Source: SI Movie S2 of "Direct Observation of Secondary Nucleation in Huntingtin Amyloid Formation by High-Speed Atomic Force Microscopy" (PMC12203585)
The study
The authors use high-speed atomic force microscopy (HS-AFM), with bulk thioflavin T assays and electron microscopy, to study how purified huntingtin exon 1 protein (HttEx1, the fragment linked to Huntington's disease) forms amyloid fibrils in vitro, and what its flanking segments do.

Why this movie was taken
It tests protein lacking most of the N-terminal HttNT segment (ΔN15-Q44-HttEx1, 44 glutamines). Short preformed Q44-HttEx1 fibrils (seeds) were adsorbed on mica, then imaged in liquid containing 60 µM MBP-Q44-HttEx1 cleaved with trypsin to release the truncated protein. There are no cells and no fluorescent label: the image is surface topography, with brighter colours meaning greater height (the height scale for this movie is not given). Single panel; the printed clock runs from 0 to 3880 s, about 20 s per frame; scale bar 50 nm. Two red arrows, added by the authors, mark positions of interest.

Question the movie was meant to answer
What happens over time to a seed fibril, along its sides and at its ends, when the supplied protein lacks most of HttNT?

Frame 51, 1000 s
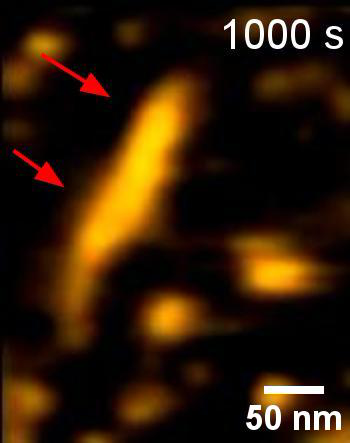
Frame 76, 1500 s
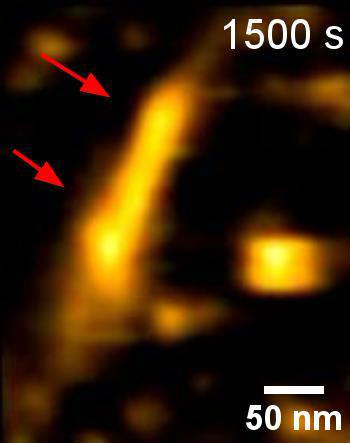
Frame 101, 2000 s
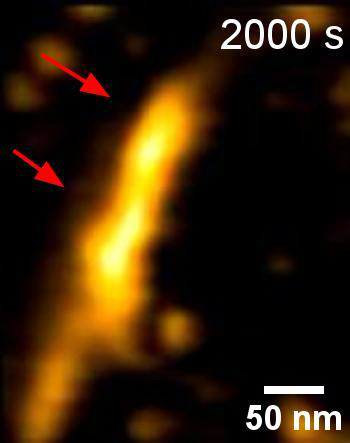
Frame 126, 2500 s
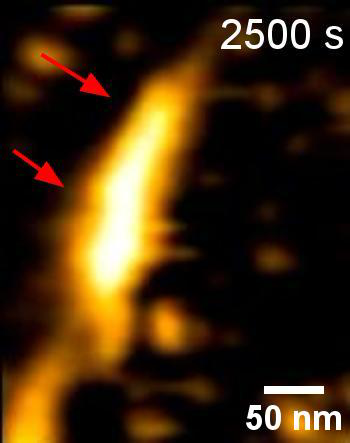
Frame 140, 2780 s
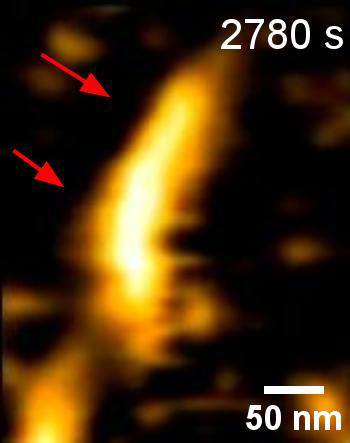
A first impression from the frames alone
Height gain is concentrated along the original seed, while the newly grown ends stay low. Seen: from about 1000 s the crest of the original seed rises in the display and the body broadens, with no lasting sideways branch. The upper extension, present from about 1080-1340 s, stays clearly lower than the seed even at 3540-3880 s, and the tall crest moves only slightly beyond the seed's upper end once field drift is allowed for. At the lower end the tall part does advance, but behind a lower filament. Known: the seed was made from protein with HttNT, and the incoming protein mostly lacks it. Inference: seed flanks carrying HttNT may recruit lateral filaments better than new segments without it, so lateral accretion could depend on HttNT in the parent rather than in the incoming protein. Alternatives: the new segments are simply younger or have fewer filaments, or the seed already held several filament ends. Late frames are saturated and the tip may be blunter.

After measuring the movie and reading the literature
Seed stays taller, but new ends thicken too
One huntingtin seed fibril stays taller than the new filament growing from its upper end, but sudden brightness jumps exaggerate its rise, the new filament later thickens too, and in the one companion movie the opposite pattern appears, so the idea that the missing N-terminal segment guides sideways growth is untested and not supported.

The tests that would settle this idea cannot be run here: there are no calibrated heights, and no movie with truncated seeds. What follows concerns two fibrils.

A short fibril of full-length Q44 exon 1 is fed protein lacking most of HttNT. The first reader saw the seed grow tall while new ends stayed low, and suggested that HttNT on the seed recruits lateral filaments.

Part of this is firmly seen. A thin extension appears at the upper end just after 1000 s, and the adjacent seed is brighter in 142 of 142 later frames, 110 of them clear of saturation.

The rest needs narrowing. The seed brightens largely in three sudden steps, across which 22 of 25 background-particle readings also brighten, against 3 of 24 in control intervals. That points to imaging or display (inference). Between steps the upper seed does not rise, although background also declines, so I do not read this as shrinkage. At equal background brightness the extension climbs from 157 to 621, or to 528 after allowing for drift, about where the seed stood at 1000-1500 s, 514. The extension lags; it does not stay low. The background standard is imperfect and may favour the extension, and a second matched comparison shows seed and extension gaining about equally.

The simplest account is the authors' own, drawn for this movie in Fig 4D: secondary filaments run along the seed and later branch. The tall ridge would be overlapping filaments. The pixels support it moderately: a shoulder moves down the right flank and a late arm leaves at the lower right. My track of the ridge front is weaker, with an outlier and a slower rate than the paper reports. Filament number is inferred.

The companion movie S1, also with truncated protein, reverses the order. The newly grown stretch just past the seed's old end is brighter than the old segment in 62 of 62 sampled frames after 2500 s. The nodule starts only some 10-25 nm beyond the old end, so I lean partly on the authors' statement that it lies on new growth. This is one counterexample, not a rule, and that the new stretch lacks HttNT follows from the Methods rather than measurement.

The paper's similar nucleation frequencies, 88% and 90%, vary incoming protein and leave the parent's role open. It reports no apparent specific sites and says HttNT may still affect surface reactivity. Shen et al. link N17 to bundling in whole samples. What remains beyond the paper is a caution on brightness and an untested question about parent HttNT.

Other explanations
1. HttNT on the seed flank promotes lateral accretion. For: seed taller in 142 of 142 frames. Against: new extension thickens later; reverse order in S1, 1 of 1, with the caveat that its nodule starts near the old end. The paper's 88% vs 90% nucleation frequencies vary the incoming protein, not the seed, so they do not test this. As main cause 0.08.
2. Display or imaging change alone. For: steps (22 of 25 vs 3 of 24 readings). Against: within-frame ordering in 142 of 142 frames. As sole cause 0.05; it is a large part of the apparent rise.
3. Tip blunting or sticking material. For: broad late features and streaks. Against: background particles remain distinct late. As main cause 0.05.
4. Seed already multi-filament. For: lumpy seed; authors' two green sites at 0 s. Not separable from the preferred reading. About 0.07 as a distinct cause.

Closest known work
PMC12203585 (source, opened): nearest. Same movie, with secondary filaments, branching and nucleation on new growth. What is left: the seed/extension brightness comparison and the step caution.
PMC5135392 (Shen et al. 2016, passages opened): Q51 exon 1 without N17 gives thin unbundled fibrils; N17 said to enhance interfibrillar contacts. Same idea about HttNT; differs as cryo-EM of whole samples, no mixed seed/extension fibril.
PMC12000517 (passages opened): HttEx1 bundling and secondary nucleation with curcumin; cites Wagner et al. 2018 on nucleated branching (not opened).
PMC10288637 (abstract in search only): secondary nucleation along Aβ42 fibrils.
Vieweg et al. (only as cited by the source): removing HttNT increased lateral association.

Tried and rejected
Row values divided by the frame's seed median: rejected, saturates after 2100 s. Linearising colours to height: rejected, curved table and no z-scale. Gain correction by background: frame-to-frame, seed regions correlate with each other at 0.66-0.79 but with background only 0.07-0.25, while the extension correlates with background at 0.68. Background matching is therefore a rough standard and may favour the extension. Duplicate frames: none. Drift: fixed particles; some box centroids switched particles and were not used. Ridge-front track: kept only as weak support because of its outlier and slow rate.

